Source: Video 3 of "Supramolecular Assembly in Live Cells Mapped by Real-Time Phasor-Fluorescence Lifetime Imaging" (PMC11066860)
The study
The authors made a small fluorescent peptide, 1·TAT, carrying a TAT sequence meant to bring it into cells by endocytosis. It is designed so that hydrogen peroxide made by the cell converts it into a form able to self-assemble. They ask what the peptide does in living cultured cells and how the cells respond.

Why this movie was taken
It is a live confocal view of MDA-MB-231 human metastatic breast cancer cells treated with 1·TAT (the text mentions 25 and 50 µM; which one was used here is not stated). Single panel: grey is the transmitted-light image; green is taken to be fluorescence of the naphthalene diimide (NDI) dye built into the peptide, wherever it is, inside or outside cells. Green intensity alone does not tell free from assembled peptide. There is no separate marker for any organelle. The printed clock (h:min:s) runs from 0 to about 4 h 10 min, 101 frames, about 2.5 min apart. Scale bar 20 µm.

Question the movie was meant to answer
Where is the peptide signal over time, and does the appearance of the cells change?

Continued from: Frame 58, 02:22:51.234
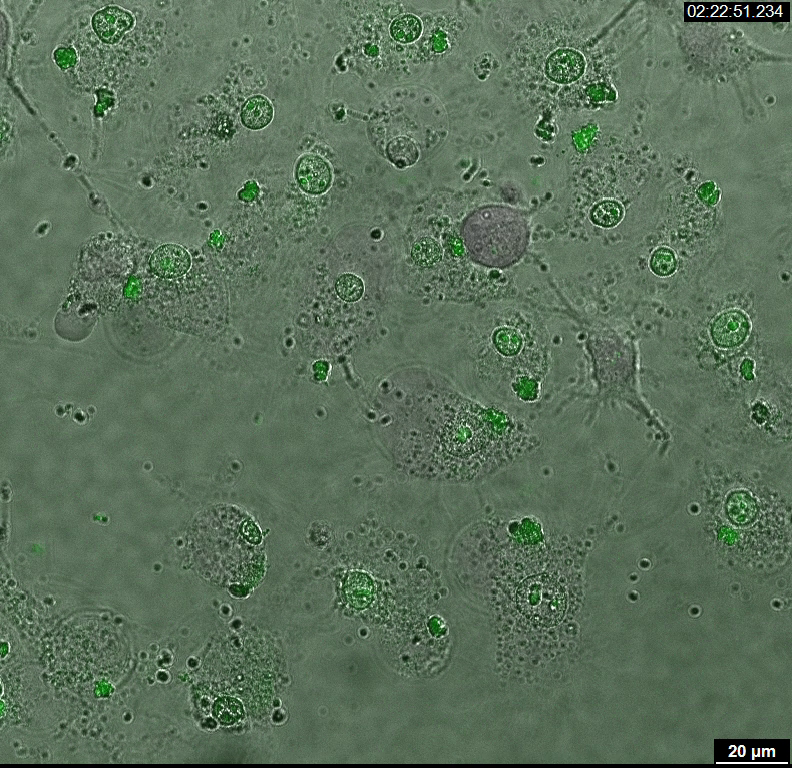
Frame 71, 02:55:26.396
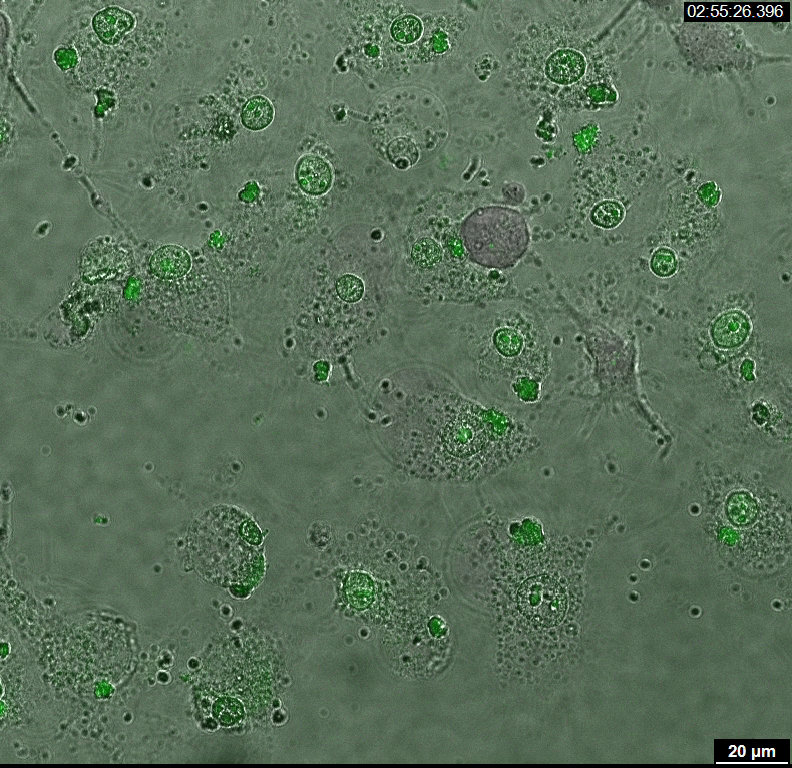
The left dying cell completes its breakdown in stages. Its smooth bleb still excludes 1·TAT at 2 h 23 min, fades by 2 h 28 min and is nearly gone by 2 h 33 min, so that membrane pocket probably burst or leaked out. By 2 h 40 min the darker upper part of the body has become a sharply edged, textured disc, probably the condensed nucleus, and both it and the crumpled remnant below carry NDI signal. Binding to newly exposed contents explains this delayed gain, though assembly cannot be excluded.

In the upper of the two lower-left ghosts, the nucleus and the granules along one side also gain signal. The gain is general: nuclei and cytoplasmic granules of leaky cells keep brightening while the medium stays constant, and the area carrying more than one and a half times the medium's signal grows by about a quarter in this half hour. Retention inside dead cells is therefore far from saturated.

The rounded cell right of centre and its elongated neighbour still exclude peptide. Each keeps small NDI spots within its outline in nearly every frame, the neighbour's hardly moving, which strengthens the case for limited endocytosis, although surface clusters remain possible. The upper-right cell's long radiating processes shorten or disappear, so at least some were transient extensions or retraction fibres, and its spreading is not sustained.

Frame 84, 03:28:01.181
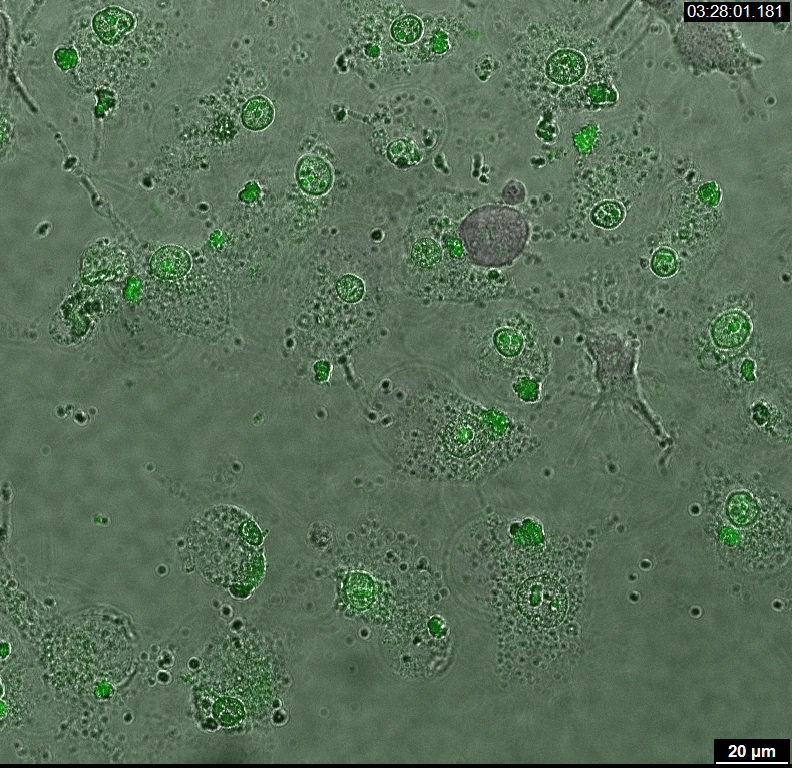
A cell that has been damaged since the first minutes now undergoes a second failure. The upper ballooned cell keeps a pale nucleus with a dark inclusion until 3 h 20 min; nuclear NDI signal starts to rise at 3 h 23 min and reaches about 1.8 times the medium's by 3 h 28 min, as the inclusion shrinks away and the nucleus becomes textured. Peptide had refilled the surrounding balloon to the medium's level about an hour earlier, so its arrival around the nucleus did not by itself label it. A late break in the nuclear envelope, or loss of contents that masked binding sites, would explain the delay; the balloon's outline remains, so its outer membrane has not collapsed.

Side lobes on the central and lower-right leaky cells also pale toward the medium, so these pockets had stayed partly sealed and are probably seeping. The crumpled remnant at the left gains signal, as do the nuclei and granules of most leaky cells.

The rounded cell still excludes peptide, and the NDI spot within its outline persists and has moved about 4 µm since 2 h 55 min while the outline hardly shifts. Such movement fits a vesicle inside the cell, though a cluster gliding on the surface is possible. The spots over its elongated neighbour stay in place, and that cell again shows fans of fine processes, while the upper-right cell's pointed extension shortens.

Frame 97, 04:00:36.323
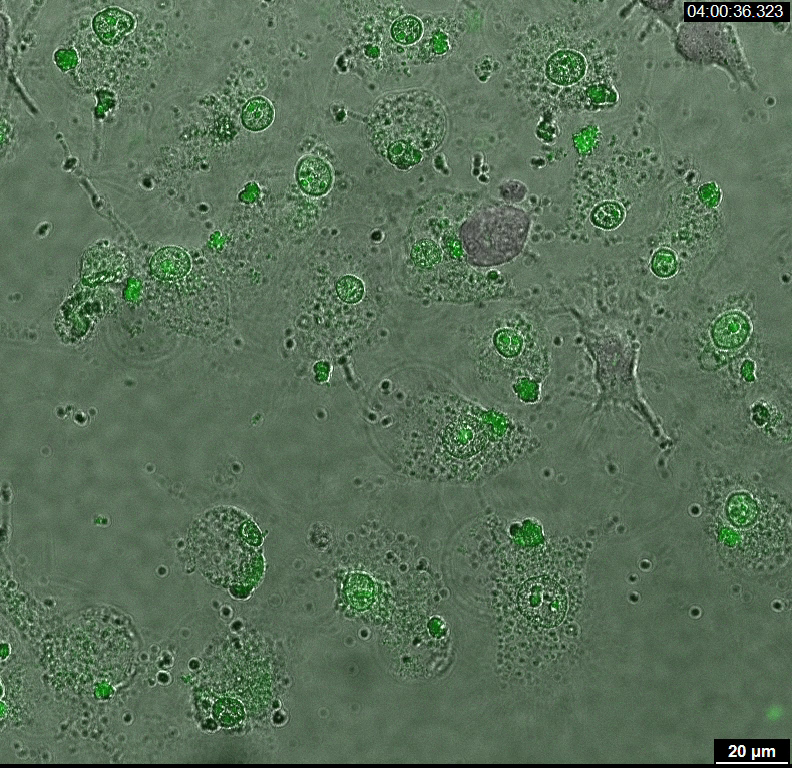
The upper ballooned cell finishes its second failure in steps. Its nucleus gains only a little more NDI signal and levels off at about twice the medium's by 3 h 40 min, so sites exposed in the abrupt step filled quickly. The balloon keeps its outline, but granules spread through it: the clear region shrinks steadily and is almost gone by 3 h 56 min, and by 4 h granules fill the balloon and its edge is sharper. Gradual breakdown of whatever held the granules around the nucleus fits better than a single rupture.

The rounded cell, still excluding 1·TAT, gives up its smooth outline and becomes angular from about 3 h 45 min. Renewed cortical activity or attachment is likely, although the left cell also turned angular before dying. Its NDI spot remains, apart from a few frames in which it is faint. The upper-right cell again extends a tapered tail, so it is still remodelling. The elongated neighbour keeps its fans and its stationary spots, compatible with limited endocytosis or fixed surface clusters.

Most other leaky cells change little in shape but keep gaining NDI signal, now across their granular cytoplasm as well as their nuclei: the area above one and a half times the medium's signal grows by about a sixth in this half hour. Peptide is still binding or assembling in dead cells rather than having reached a plateau.

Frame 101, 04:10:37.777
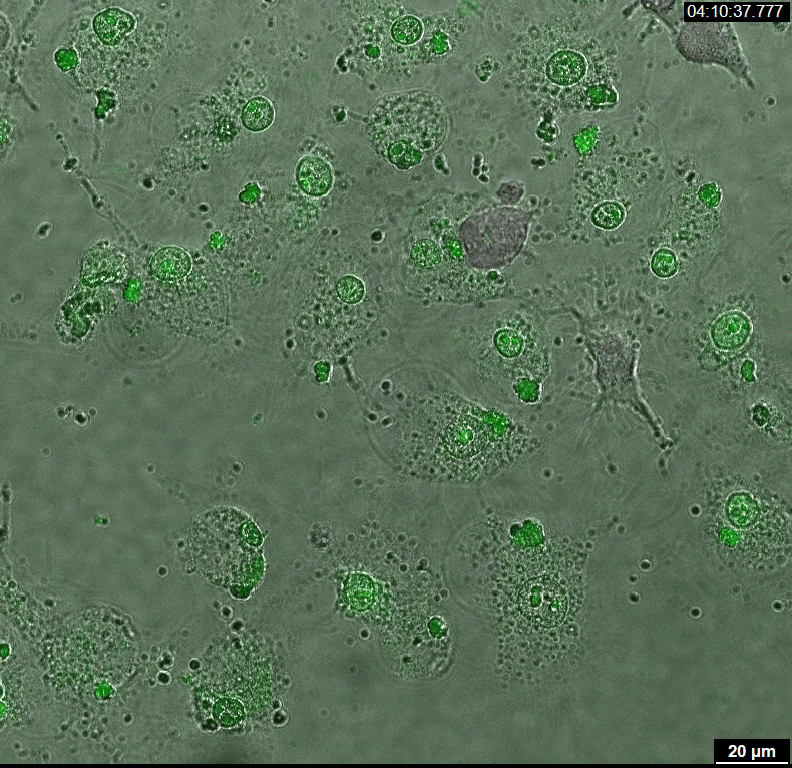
Membrane failure is still reaching sealed cells at four hours. At the upper-left edge, a cell mostly out of view keeps a dark body and a thick stump of its process until about 4 h 03 min; by 4 h 06 min the visible body is pale and granular and the process is thinner. It has probably leaked and lost its cytoskeletal support, though so little of it is visible that retraction could contribute.

The rounded cell right of centre still excludes 1·TAT and draws out a sharp corner from about 4 h 05 min, consistent with local adhesion or cortical tension. The NDI spot near its middle has now lasted about two hours, and those over its elongated neighbour about three, so limited endocytosis is plausible, but one plane cannot exclude surface clusters. The neighbour keeps its fans, and the upper-right cell its tail.

Most leaky cells, including the twice-failed upper one, are little changed over these ten minutes. Their strongest NDI signal stays on condensed nuclei and debris, so most peptide retention here follows membrane failure; whether assembly caused that failure remains untested.

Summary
MDA-MB-231 cells bathed in 1·TAT lose their membrane barrier one by one, and NDI signal then builds up on their exposed contents. At the start it fills the medium; about half the cells exclude it well and a few already leak. From about 5 min many more pale toward the medium, nuclei included, which fits leakage better than endocytosis. Granules replace threadlike cytoplasm, cells balloon from about 12 min, and most nuclei condense by about 15 min or later. Loss of ion and volume control probably drives this sequence. Ballooned cells then hold less peptide than the medium again for one to two hours before refilling.

Condensed nuclei, debris and finally granular cytoplasm keep gaining NDI signal to the end, with no clear plateau. Failure continues late: the two lower-left cells leak from about 1 h 10 min and 1 h 35 min, and the left rounded cell collapses by 2 h 18 min. Three clearly visible cells still exclude peptide at 4 h 10 min and keep changing shape, so they are probably alive.

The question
The movie answers the appearance question clearly and the location question partly. Peptide signal starts mainly in the medium (0 min), enters leaky cells (5 to 17.5 min), then concentrates on nuclei and debris (1 h 02 min, 2 h 55 min, 4 h 10 min). The same frames show organelle fragmentation, ballooning and nuclear condensation. Strong signal in the dead-looking cells follows barrier loss. Two survivors carry small NDI spots for two to three hours, one of which moves several micrometres, so limited endocytosis is plausible; surface clusters are not excluded. The movie does not show assembly, its dependence on hydrogen peroxide, or whether peptide rather than illumination causes death, because it has no assembly readout or untreated control. The study's companion lifetime movies of treated cells do show nuclei, debris and puncta inside excluding cells in lifetime classes distinct from the medium, so simple binding should not be assumed.

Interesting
Leaky cells can exclude peptide again. The upper cell matches the medium at 5 to 7.5 min, falls to about 55 to 60% as it balloons, refills by about 2 h 23 min, yet its nucleus brightens only from 3 h 23 min. Small or partly resealed lesions, then a second barrier at the nucleus, would explain this; the sequence is clear, its cause uncertain, and cell thickness may contribute. Graded-size dextrans, a membrane dye and a nuclear-envelope marker would test it.

What the nuclear signal means is open. It could be peptide on nucleic acids or proteins, or assembly there. Some NDI–amino acid dyes are quenched on binding DNA or RNA [PMC7445415], so brightening is not a simple DNA readout. RNase or DNase treatment, a non-TAT NDI control and a non-assembling TAT peptide would separate these.

Cells fail anywhere from minutes to hours, and some survive. Differences in peroxide, peptide binding or membrane repair could explain this. A related TAT peptide that assembles in response to glutathione caused blebbing, actin loss and caspase activation in the same cell line [PMC12224938], so damage from assembly is as plausible as direct lysis. The variation is certain, the cause a guess. A peroxide sensor, catalase, a non-convertible peptide, a caspase reporter and reduced illumination would separate these.

